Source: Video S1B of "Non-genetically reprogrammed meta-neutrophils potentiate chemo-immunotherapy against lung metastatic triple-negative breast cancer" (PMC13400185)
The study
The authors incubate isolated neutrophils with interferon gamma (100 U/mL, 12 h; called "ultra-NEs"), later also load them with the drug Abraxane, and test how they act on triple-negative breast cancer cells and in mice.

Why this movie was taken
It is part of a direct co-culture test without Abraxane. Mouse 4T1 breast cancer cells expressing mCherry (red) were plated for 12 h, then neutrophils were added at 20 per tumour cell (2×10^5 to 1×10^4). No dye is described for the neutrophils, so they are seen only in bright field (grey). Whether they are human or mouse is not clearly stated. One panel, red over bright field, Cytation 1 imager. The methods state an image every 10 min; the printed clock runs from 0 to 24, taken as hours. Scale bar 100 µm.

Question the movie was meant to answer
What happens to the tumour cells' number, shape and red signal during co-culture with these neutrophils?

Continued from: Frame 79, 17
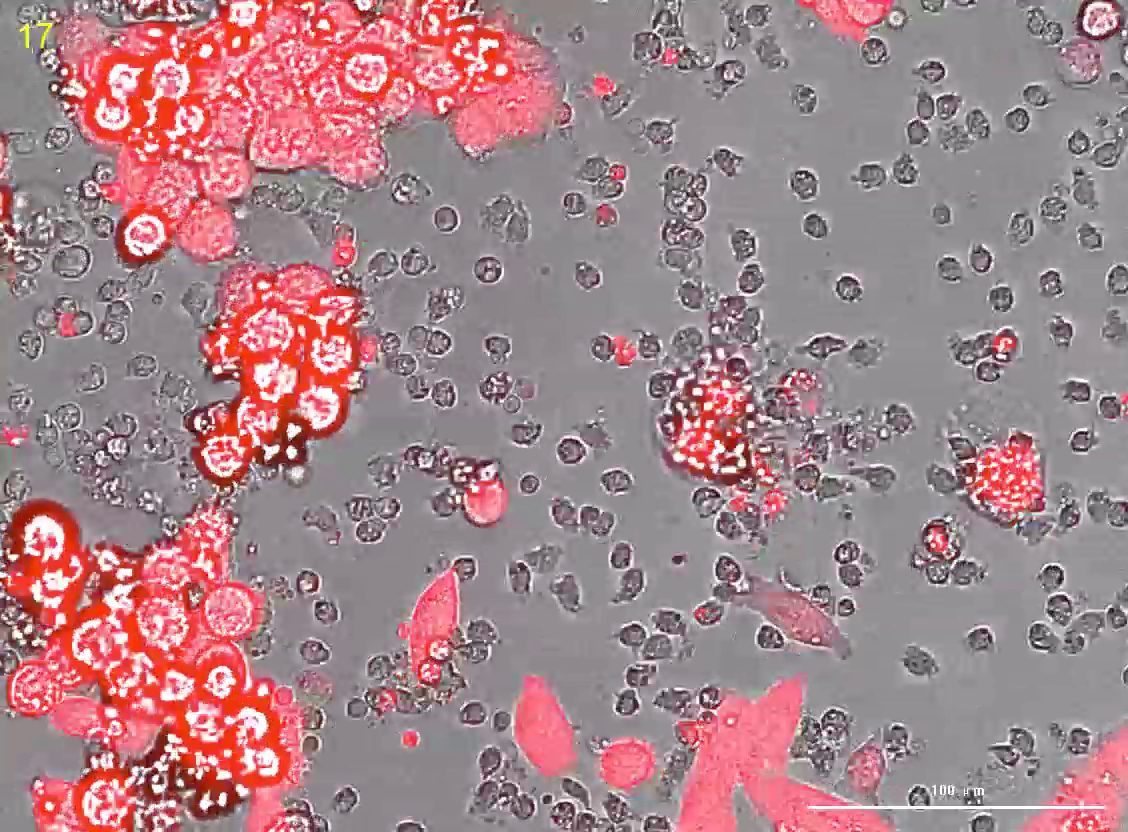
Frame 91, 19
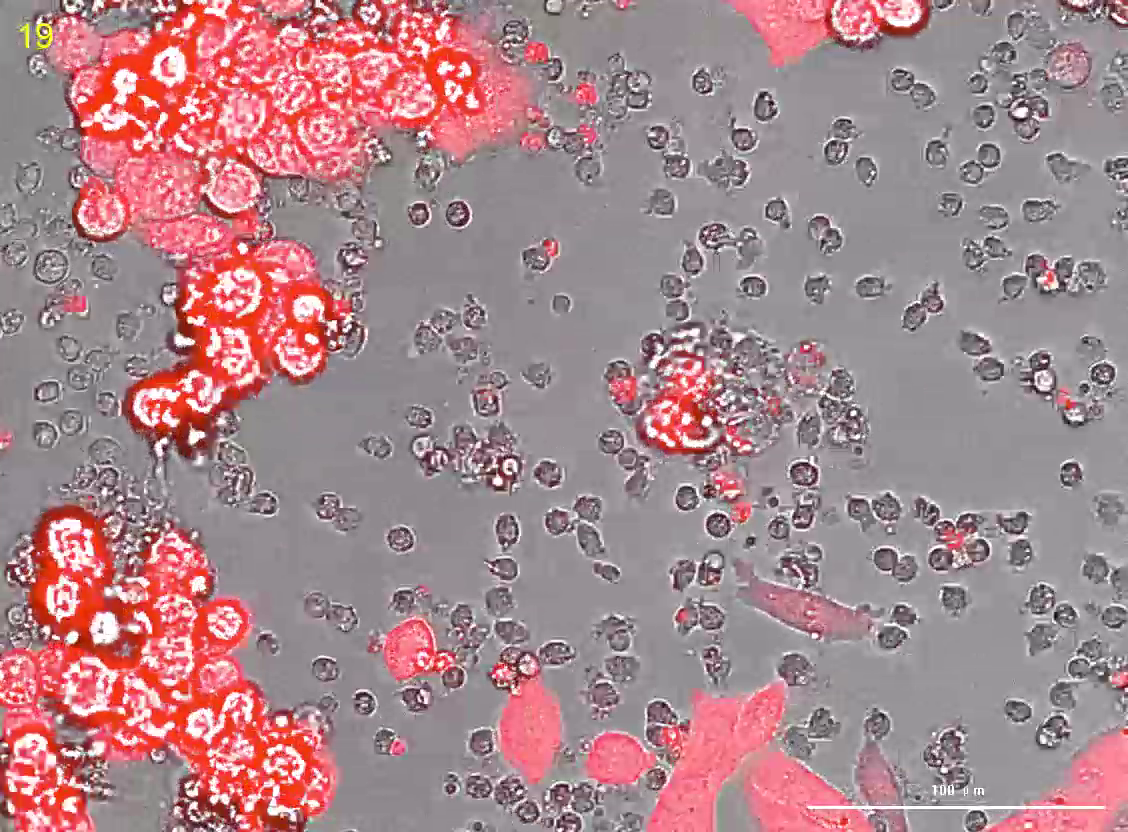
A small tumour cell that had carried neutrophils for hours now loses its contents, the clearest contact-associated death here. The smooth cell of about 15 µm left of the field's centre loses its mCherry within one imaging step, leaving a granular ghost of similar size beside the same two refractile, neutrophil-sized cells. Lysis is therefore likely and detachment unlikely; attached neutrophils could have caused it, but long contact alone does not prove this.

The right-hand cell first gathers into a granular sphere about 26 µm wide, then drifts with increasing speed out of view. It stays brightly mCherry-positive throughout, so detachment with apoptotic-like blebbing fits.

The large central cell declines gradually instead: its mCherry shrinks toward one side while pale granular material and neutrophils fill the other, fitting leakage and debris clearance.

The small spindle beside the lower-left island, spread since early in the co-culture, rounds quickly in the later part of the interval with small lobes. The dim spindle formed by the bottom passenger stays extended. The middle-left cluster nears the upper island through a flattened cell, while a thin strand lacking mCherry spans its broken lower link, perhaps a retraction fibre or neutrophil DNA.

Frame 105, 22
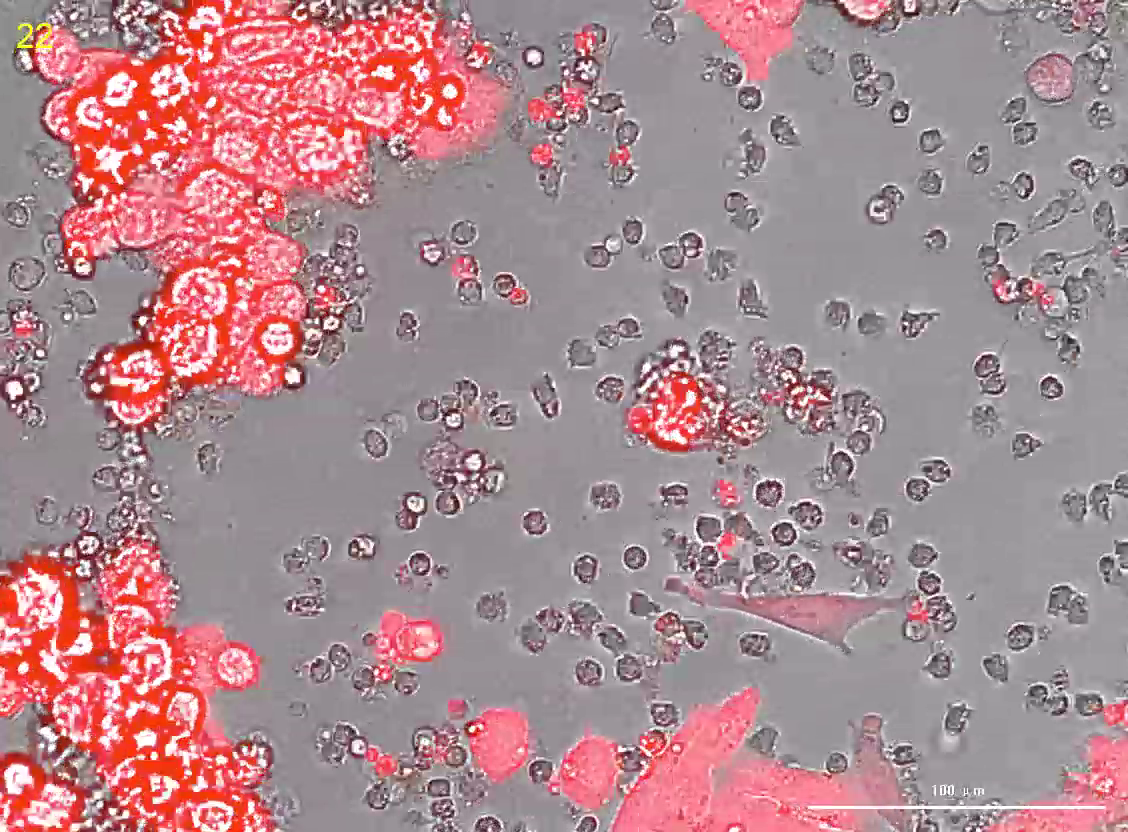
The tumour cells diverge further: the clustered ones consolidate adhesions while the isolated dying one is reduced to a remnant. The middle-left cluster joins the upper island broadly as cells flatten and spread across their gap, so its viable cells still adhere despite neutrophils at the edge. The lower-left island later spreads a flat, mCherry-filled edge, and the dim spindle lengthens gradually from about 55 to 85 µm, so it remains well anchored.

The large central cell breaks up. Its pale half separates into clumps with mCherry scraps among neutrophils, leaving a compact, bright body about 25 µm wide; this favours fragmentation over the steady leakage I described. The neutrophil rosette still surrounds its mCherry fragment, hours after it left the right-hand cell, so neutrophils can hold tumour debris without dispersing it; whether any is inside them is unclear. The rounded former spindle near the lower-left island becomes a smooth sphere with several lobes, retaining mCherry, which fits apoptotic or reversible blebbing.

The unlabelled strand persists and gathers beads and neutrophil-sized cells, somewhat favouring sticky debris or neutrophil DNA over a retraction fibre.

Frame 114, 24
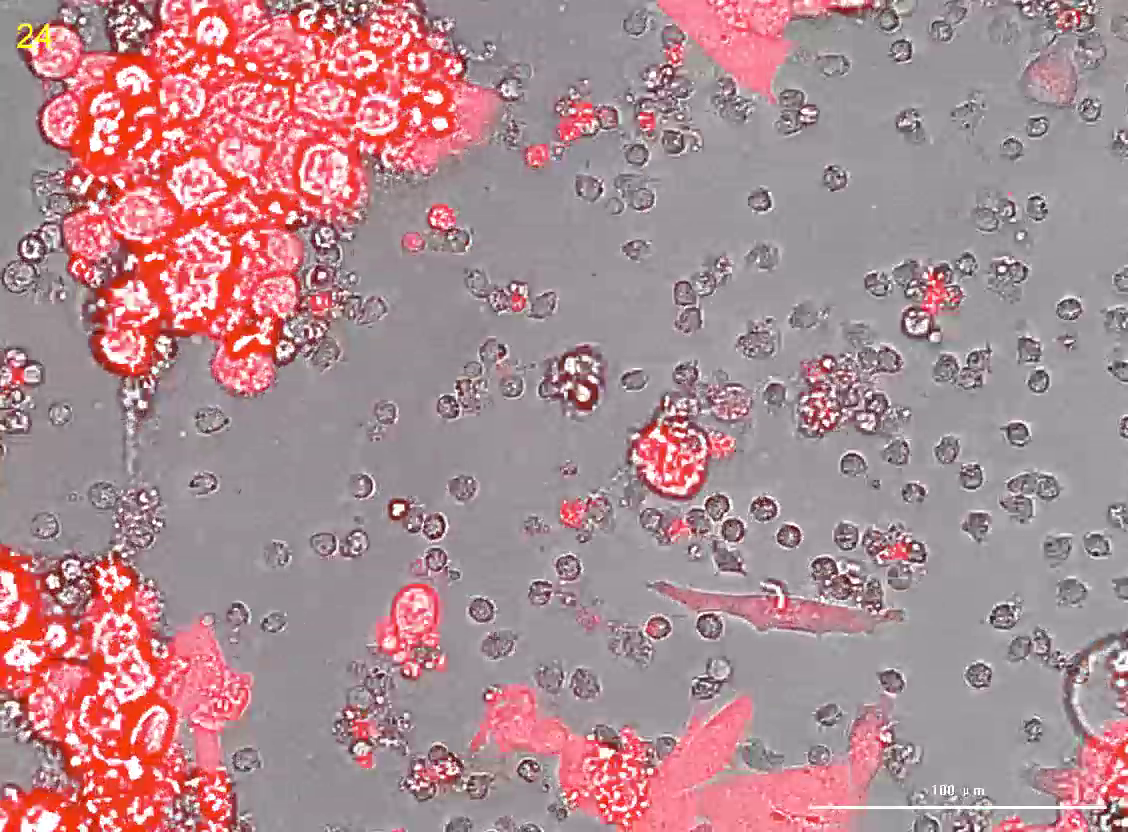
At the end of the co-culture, many clustered and spread tumour cells persist, but one large cell swells and loses its mCherry. At the right edge, beside the bottom-right tumour cells, a smooth mCherry-filled sphere comes into view; within the last two or three imaging steps its outer part clears to a pale, widening balloon and mCherry remains only as clumps. This fits membrane failure with swelling, as in necrosis or late apoptosis, though the edge hides part of the cell. Few neutrophils touch its visible side.

The upper and middle-left groups pack into one mound as flat cells between them round up, probably because contractile cell-cell adhesion outpulls the matrix. The dim spindle narrows but keeps its length near 85 µm.

At the bottom, one smooth, rounded cell abruptly turns lobed within about one imaging step, then flattens and reaches its neighbour, fitting blebbing during respreading, perhaps after mitosis, better than death. The neighbour gains a beaded mCherry mound, perhaps a dying cell or adherent fragments.

The central remnant stays bright while its pale cap disperses. The clump around the earlier lysed cell's ghost compacts and shifts about 50 µm, so it is loosely attached. Death is patchy, and this movie alone cannot assign it to neutrophils.

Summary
The co-culture sets adhesion, division and death of mCherry-making 4T1 cells against contact with motile, probably IFNγ-treated neutrophils. At clock 0 most tumour cells are spread in islands with neutrophils settled between them. By clock 5 the islands have contracted into rounded cells, probably as contractility and cell-cell adhesion outcompete matrix grip, yet some spread again by 10–14. Two large isolated cells round up from about clock 6–7, perhaps for mitosis. One splits and re-fuses without producing settled daughters; the other throws out and withdraws lobes, then covers a neighbour that rounds against it. After about clock 15 both deteriorate: one detaches by 19, while the other shrinks to a bright, granular remnant by 24. Other cells lose mCherry abruptly near clock 10, between 17 and 19, and at 23–24, suggesting lysis; the second of these carried attached neutrophils. Clustered cells pack into a large upper mound, and spread cells persist at the bottom. Most neutrophil contacts are transient, but one rosette holds an mCherry fragment from about 14 to 24. Death is patchy and asynchronous, without a consistent preceding swarm.

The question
This movie answers the question partly. Shape changes most clearly: flat islands (clock 0) become rounded clusters (5) and dense mounds (24), though some cells respread (14, 24). Several isolated cells die or detach (10, 14–24), but total number cannot be read, because mounded cells overlap, the field shifts and cells enter or leave. The mCherry-covered area dips from about 23% of the field near clock 1 to just under 20% near 8–10 and is back near 23% by 24, so the movie shows neither wholesale killing nor clear net growth. Local mCherry loss accompanies probable lysis and fragmentation. In the paper's companion movie, probably the untreated-neutrophil control, neutrophils crowd the tumour cells at least as heavily at 2–5, the cells stay mostly spread until about 12 and then round up, mCherry-covered area stays near 10–14%, and neutrophils crumble into granular debris near 24. Thus neither early crowding nor late rounding is special to this movie. Tumour and neutrophil densities and focus differ, and there is no tumour-only movie, so one field of each cannot show whether neutrophils or IFNγ caused the deaths.

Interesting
1. A large isolated tumour cell splits, re-fuses, flattens and splits again before it detaches, and its neighbour lobes and recovers before it dies. They may fail cytokinesis and die later as polyploid cells. Confidence is moderate for reversibility, low for failed division. Histone and membrane reporters plus a caspase dye would distinguish this from blebbing, with tumour-only cultures as control.

2. Neutrophils pile onto a flat, living tumour cell (13), then come away around an mCherry fragment (14) that they still surround at 24. They could have bitten it off, as neutrophils do with antibody-coated breast cancer cells [PMC12025517], or gathered on a shed bleb or debris. Confidence is high for the association, low for biting or uptake. Labelled neutrophils, confocal imaging and a pH-sensitive tumour label would test it.

3. Islands become mounds while some single cells stay spread. Neutrophil proteases might weaken matrix adhesion, or crowding and contractility might suffice; clustering might also protect cells. Confidence is high for compaction, low for cause or protection. Protease or myosin inhibitors, neutrophil-conditioned medium and survival tracking by cluster size would test these.

